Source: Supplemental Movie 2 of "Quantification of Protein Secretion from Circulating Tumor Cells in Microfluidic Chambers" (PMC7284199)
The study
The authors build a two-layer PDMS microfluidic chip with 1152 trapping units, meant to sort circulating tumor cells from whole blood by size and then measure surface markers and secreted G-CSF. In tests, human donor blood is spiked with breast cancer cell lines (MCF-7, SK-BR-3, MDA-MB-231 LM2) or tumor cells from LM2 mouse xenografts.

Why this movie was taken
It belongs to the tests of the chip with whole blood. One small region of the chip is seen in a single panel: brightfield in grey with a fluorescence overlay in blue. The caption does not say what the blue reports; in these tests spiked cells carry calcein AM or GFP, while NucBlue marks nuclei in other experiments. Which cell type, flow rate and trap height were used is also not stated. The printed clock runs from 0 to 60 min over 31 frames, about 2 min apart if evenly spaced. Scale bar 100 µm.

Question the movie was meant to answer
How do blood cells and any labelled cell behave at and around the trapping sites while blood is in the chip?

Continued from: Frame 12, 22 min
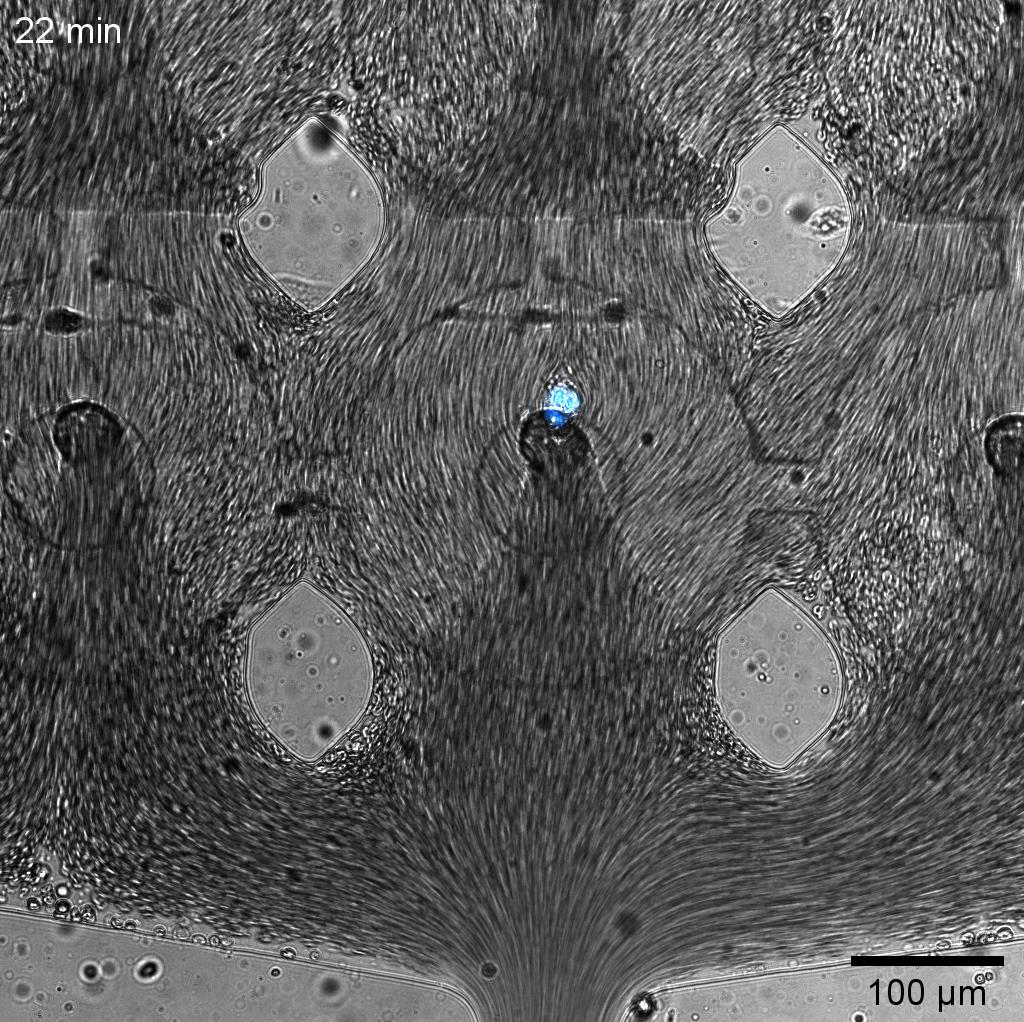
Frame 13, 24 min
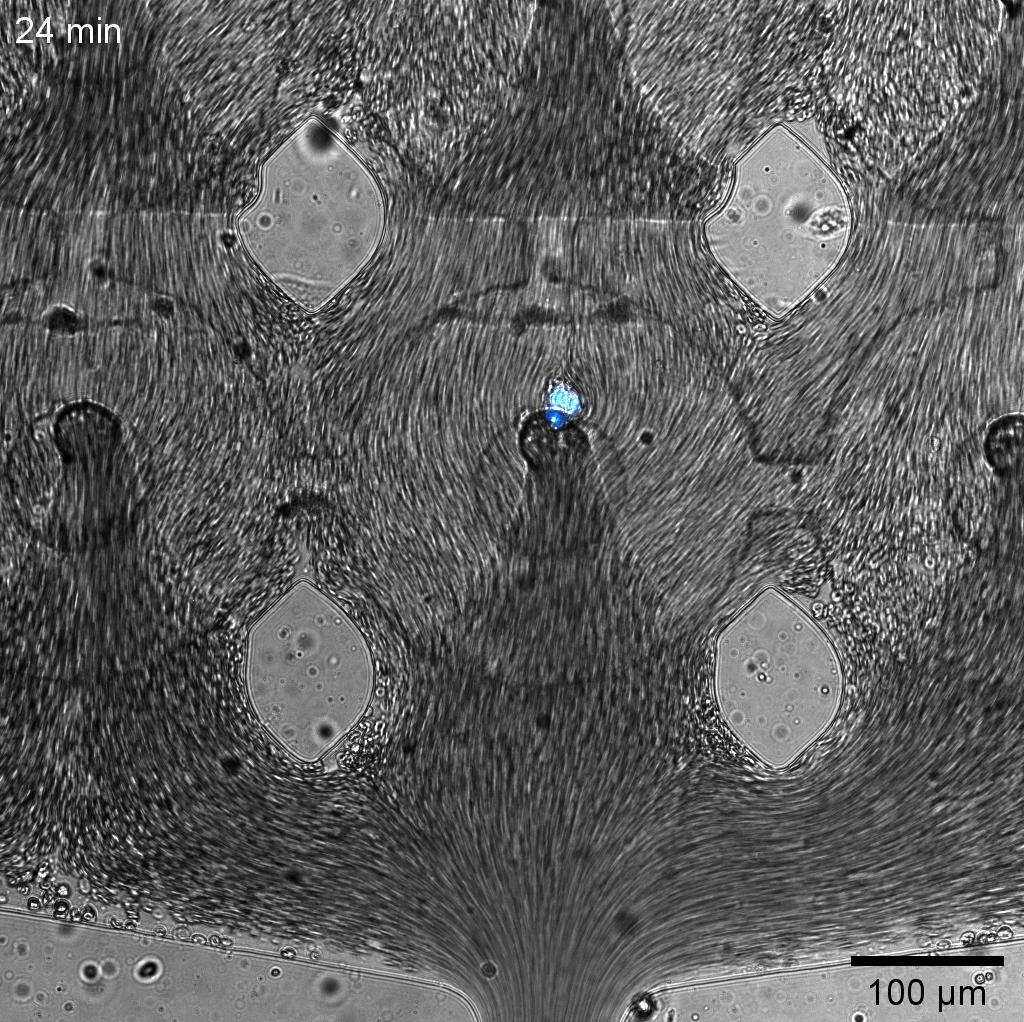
The captured object still holds, but the material on its downstream face looks compacted or less distinct. The separate refractile bodies that stood out beyond the labelled front now form a thinner, more irregular rim, and red cells close in nearer to it. A loosely held layer could be trimmed by shear this way; blebs flattening or rolling out of focus would look similar. My reading of stable attachment should therefore be limited to part of the cap.

The labelled body beyond the rim tapers more toward its front, while the lobe inside the trap is narrower and perhaps 1 µm deeper. So small a shift is within what rolling or focus could give. The passage through the gap remains paused, with a little over a third of the labelled area still on the funnel side.

Cell-free patches, probably plasma, have appeared along the upper left-hand pillar and beside the lower one, while red cells crowding below the upper pillar's tip look fewer. Such pockets are slow, so small local shifts of cells can open or fill them. The neighbouring traps remain open.

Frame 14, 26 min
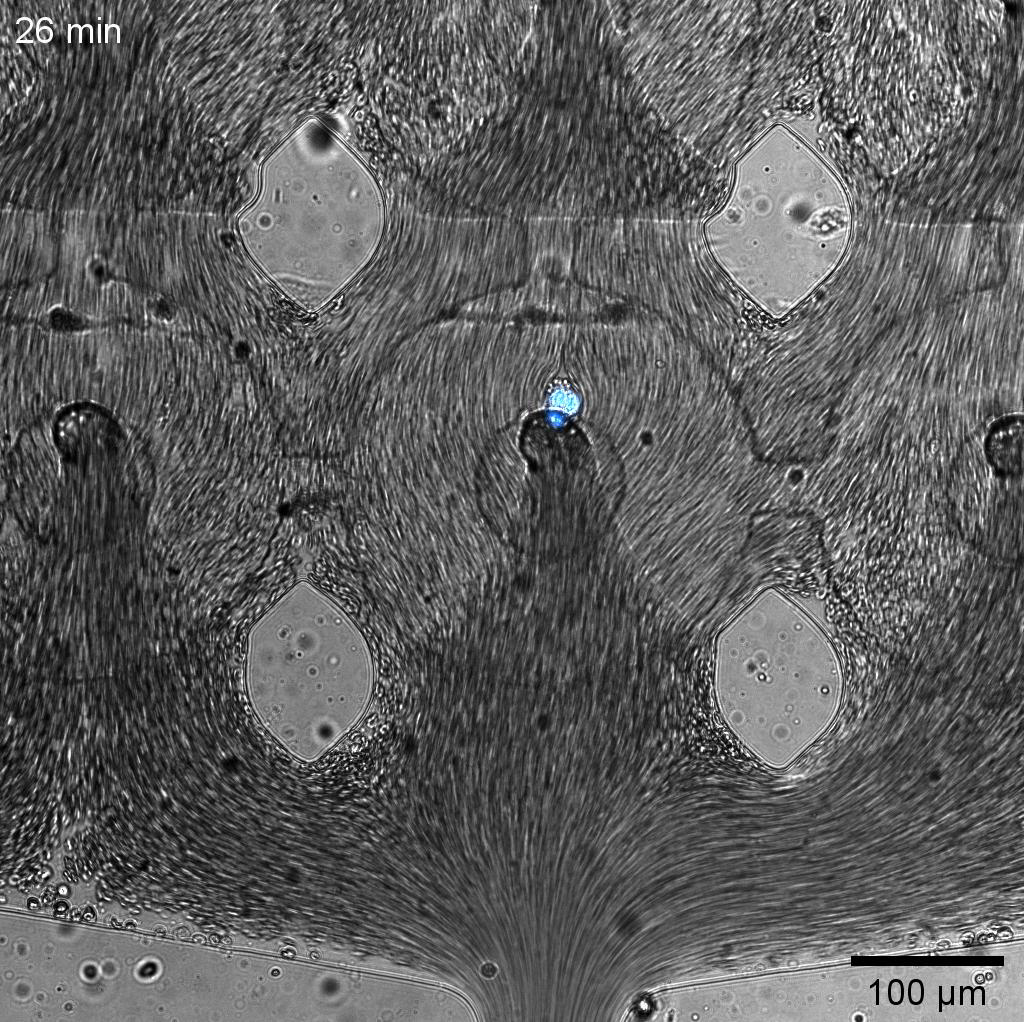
The labelled object still holds at the rim, and the refractile bodies on its downstream face stand out again as separate beads, about 3 µm each. Their return in the same place makes stripping at 24 min unlikely; a small focus change probably hid them, as the trap rim is also crisper now. They have therefore probably stayed put for about eight minutes, which favours surface blebs or attached platelets over loosely lodged red cells. The labelled body beyond the rim is round again and the inner lobe no deeper, so the slight elongation was not sustained and the passage is still paused.

Red cells again rejoin at a sharp point beyond the beads, leaving a small clear wedge, probably plasma sheltered in the object's wake. Below the upper left-hand pillar, a small slow group remains at its tip, where the flow divides. Red cells have refilled the clear patch along its upper flank, as expected of shifting plasma. The neighbouring traps remain open.

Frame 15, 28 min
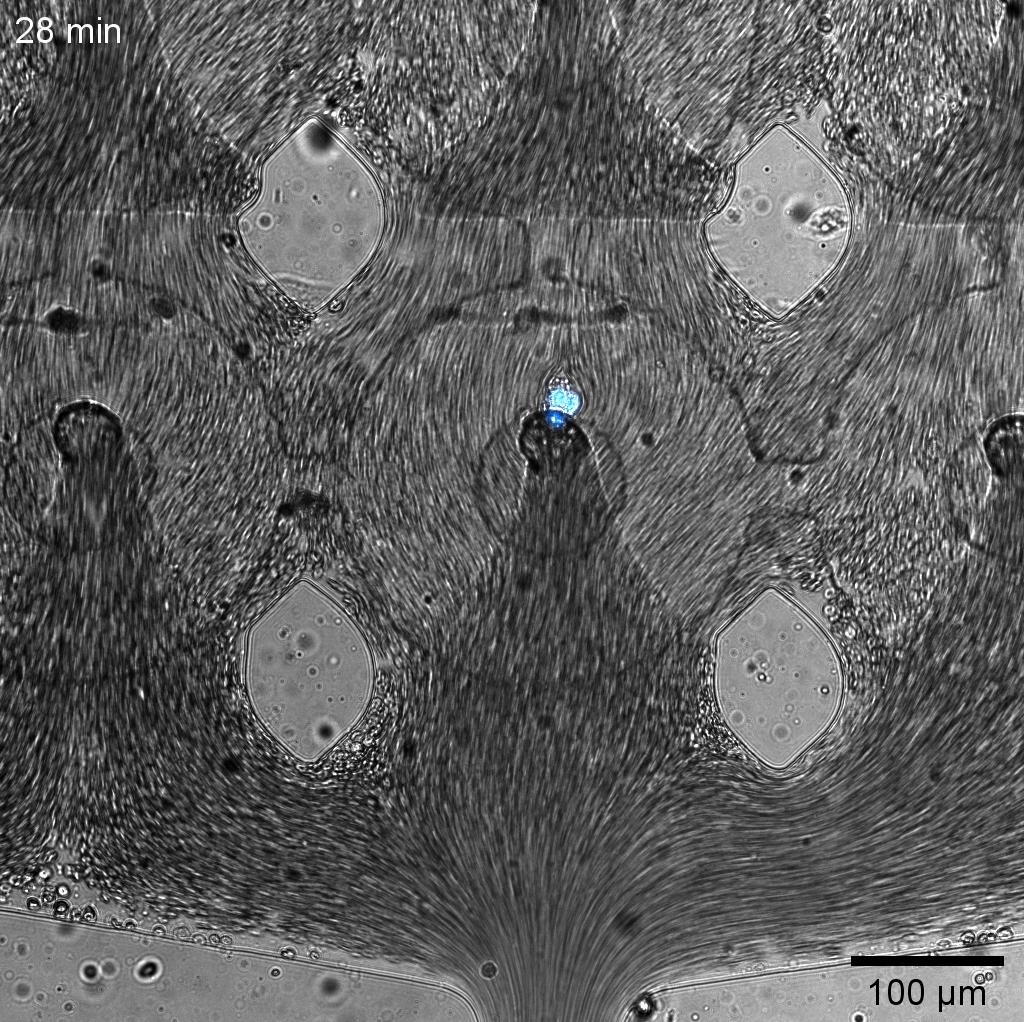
The captured object still holds, and the unlabelled material on its downstream face now forms a fuller, pointed cap. The beads sit in more than one layer, and a thin tapered outline encloses them about 10–13 µm beyond the labelled front, where a mostly clear wedge lay at 26 min. Blebs, platelets or loose material collecting in the sheltered wake would fit, but so would plasma with a few red cells held briefly. The outline must last before I call it growth, since this wedge has come and gone. The beads themselves have now stayed for about ten minutes.

The two outer domains are distinct again, with a notch between them, so the earlier blurring was not fusion; a small cluster or one lobed cell remains possible. The share left inside the funnel tip is unchanged at just under 40%, so the remaining lobe is still resisting passage.

Plasma again fills sheltered downstream flanks of both right-hand pillars, while the stalled red cells at the upper left-hand pillar's tip remain few. Red cells still stream through the neighbouring traps.

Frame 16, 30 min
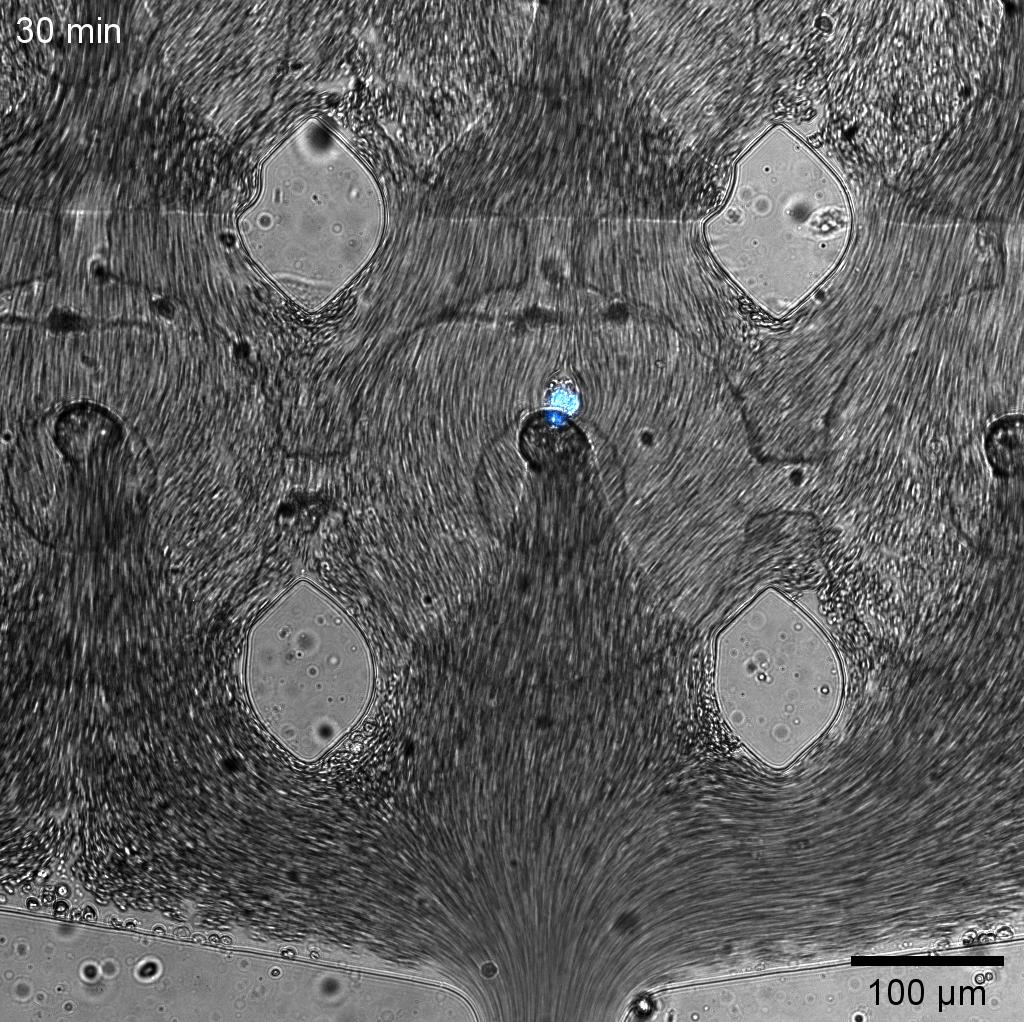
The captured object still holds, but the pointed cap from 28 min did not last as a closed structure, so I do not count it as growth. Its thin tapered outline has opened into a diffuse, mostly clear wedge where red cells rejoin, as expected of plasma sheltered briefly behind an obstacle. The beads beneath remain as a lumpy layer on the downstream face after about 12 minutes, which still favours surface blebs or attached platelets.

The labelled body beyond the rim keeps its width of about 23 µm, while the notch between its domains has blurred. The trap rims have sharpened, so a focus change probably explains the blur, and neither fusion nor separation is shown. The inner lobe still holds about 40% of the labelled area, so the object has not moved on through the gap.

Red cells have partly refilled the clear flanks of the right-hand pillars and gathered again below the upper left-hand pillar's tip. These pockets therefore keep exchanging cells instead of clogging, and the neighbouring traps remain open.

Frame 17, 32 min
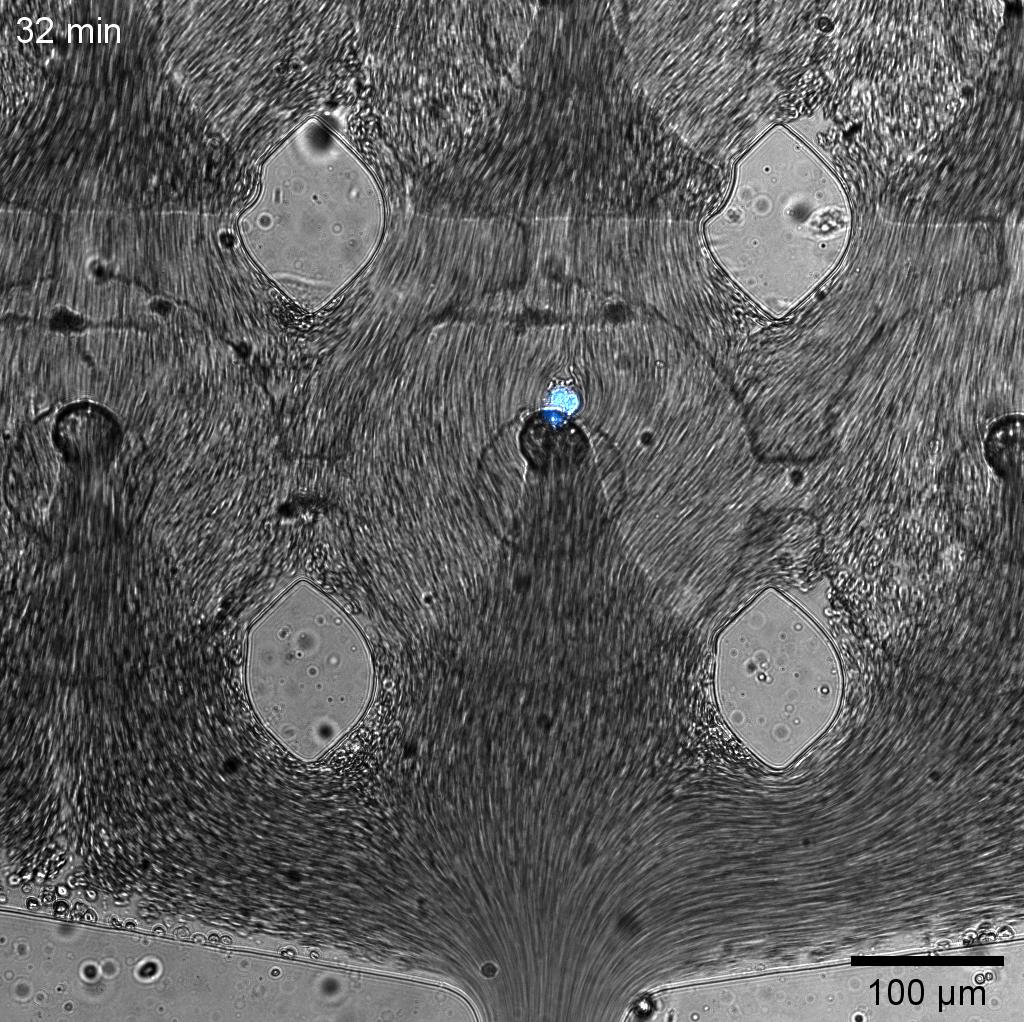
The captured object still holds, and its two outer domains are distinct again, a larger one beside a smaller rounded one. This supports my reading that the blur at 30 min came from focus and not fusion, but it still cannot separate a small cluster from one lobed cell. The part inside the funnel tip looks slightly broader just under the rim, roughly 23 µm against 21, and its tip is no deeper. The remaining lobe is probably being flattened against the gap from the funnel side, which still resists its passage.

The unlabelled layer on the downstream face is thinner, now mostly a single row of beads. Some has persisted for about 14 minutes, so surface blebs or attached platelets remain likely, but without net growth. A thin bright strand beside the wedge may be a red cell passing or a loose filament.

Plasma again clears flanks of both right-hand pillars, and the stalled red cells below the upper left-hand pillar have shrunk to a compact group at its tip. Both pockets keep exchanging cells, and the neighbouring traps stay open.

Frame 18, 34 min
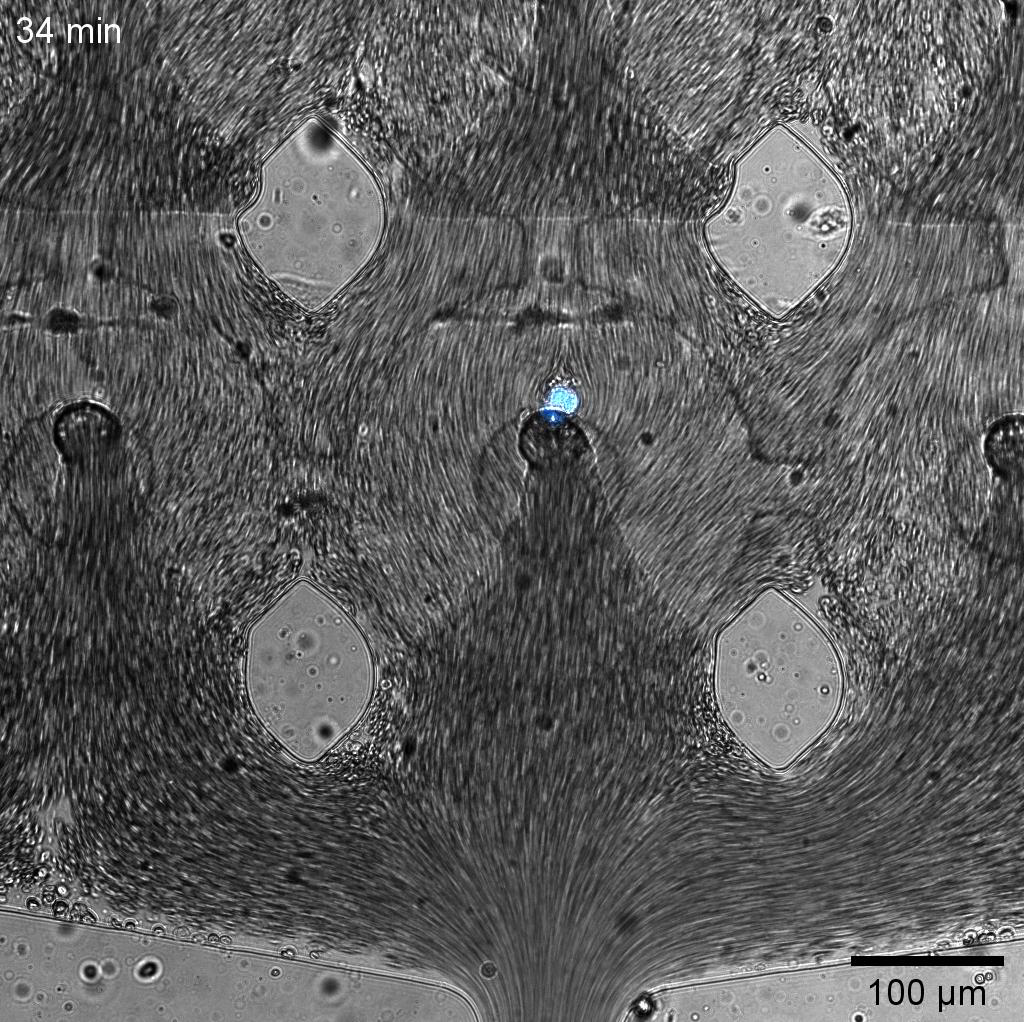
The captured object still holds after 34 minutes, and the unlabelled beads on its downstream face stand in more than one layer again, under a pointed wedge where red cells rejoin evenly from both sides. The single row at 32 min was therefore not lasting thinning. The layer has now varied in thickness several times without net growth, which fits a small core of blebs or attached platelets, with loose material or plasma coming and going in the wake. The bright strand beside the wedge has gone, so it was probably a passing red cell or a loose filament, not an anchored fibre.

The notch in the labelled body has blurred, but the chip's outlines have also changed sharpness, so focus could explain this. The lobe inside the trap is still wide but slightly shallower and dimmer, so the long pause may be giving way to slow creep; the change is too small to be sure.

Near the chamber wall at lower left, a small clear pocket, probably plasma, has opened among slow red cells. Stalled cells below the upper left-hand pillar have spread slightly, while the neighbouring traps stay open.

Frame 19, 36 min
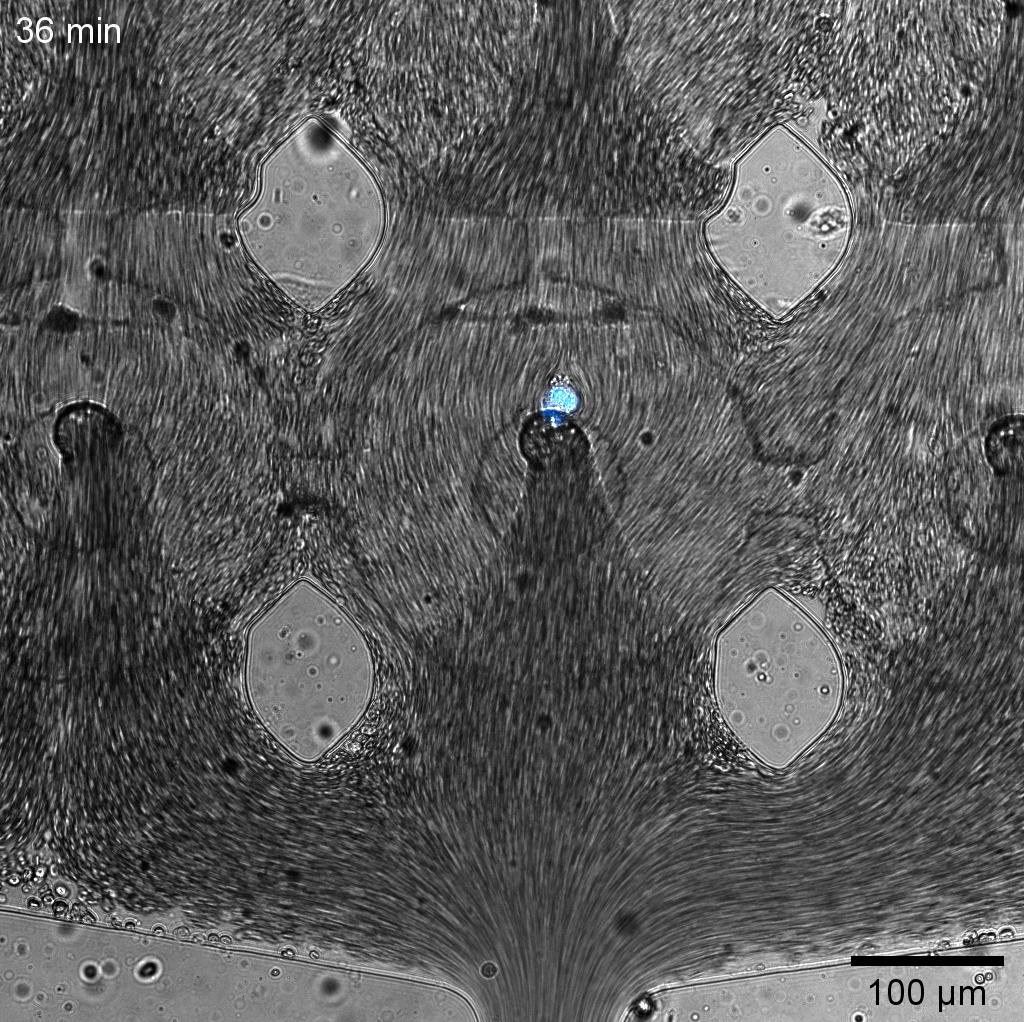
The captured object is creeping through the gap again after its long pause. The share of its labelled area still inside the funnel tip has slipped from about 37% to 33%, and the part beyond the rim reaches about 15 µm. Each step is small and the focus has shifted, but depth and area change in the same direction. The overall labelled width beyond the rim, about 27 µm, has not changed, so this is slow extrusion, not cell spreading.

The unlabelled beads now sit as a compact, layered cap about 11 µm across on the downstream face, where at 34 min they were scattered over nearly 20 µm. Flow closing behind the object may have gathered loosely attached platelets there; blebs on a rolling surface would fit too. Either way, there is no clear net growth.

Red cells have partly refilled the clear flank of the lower right-hand pillar, while plasma has widened the patch at the upper one's tip. The sheltered pockets keep exchanging cells, and the neighbouring traps stay open.

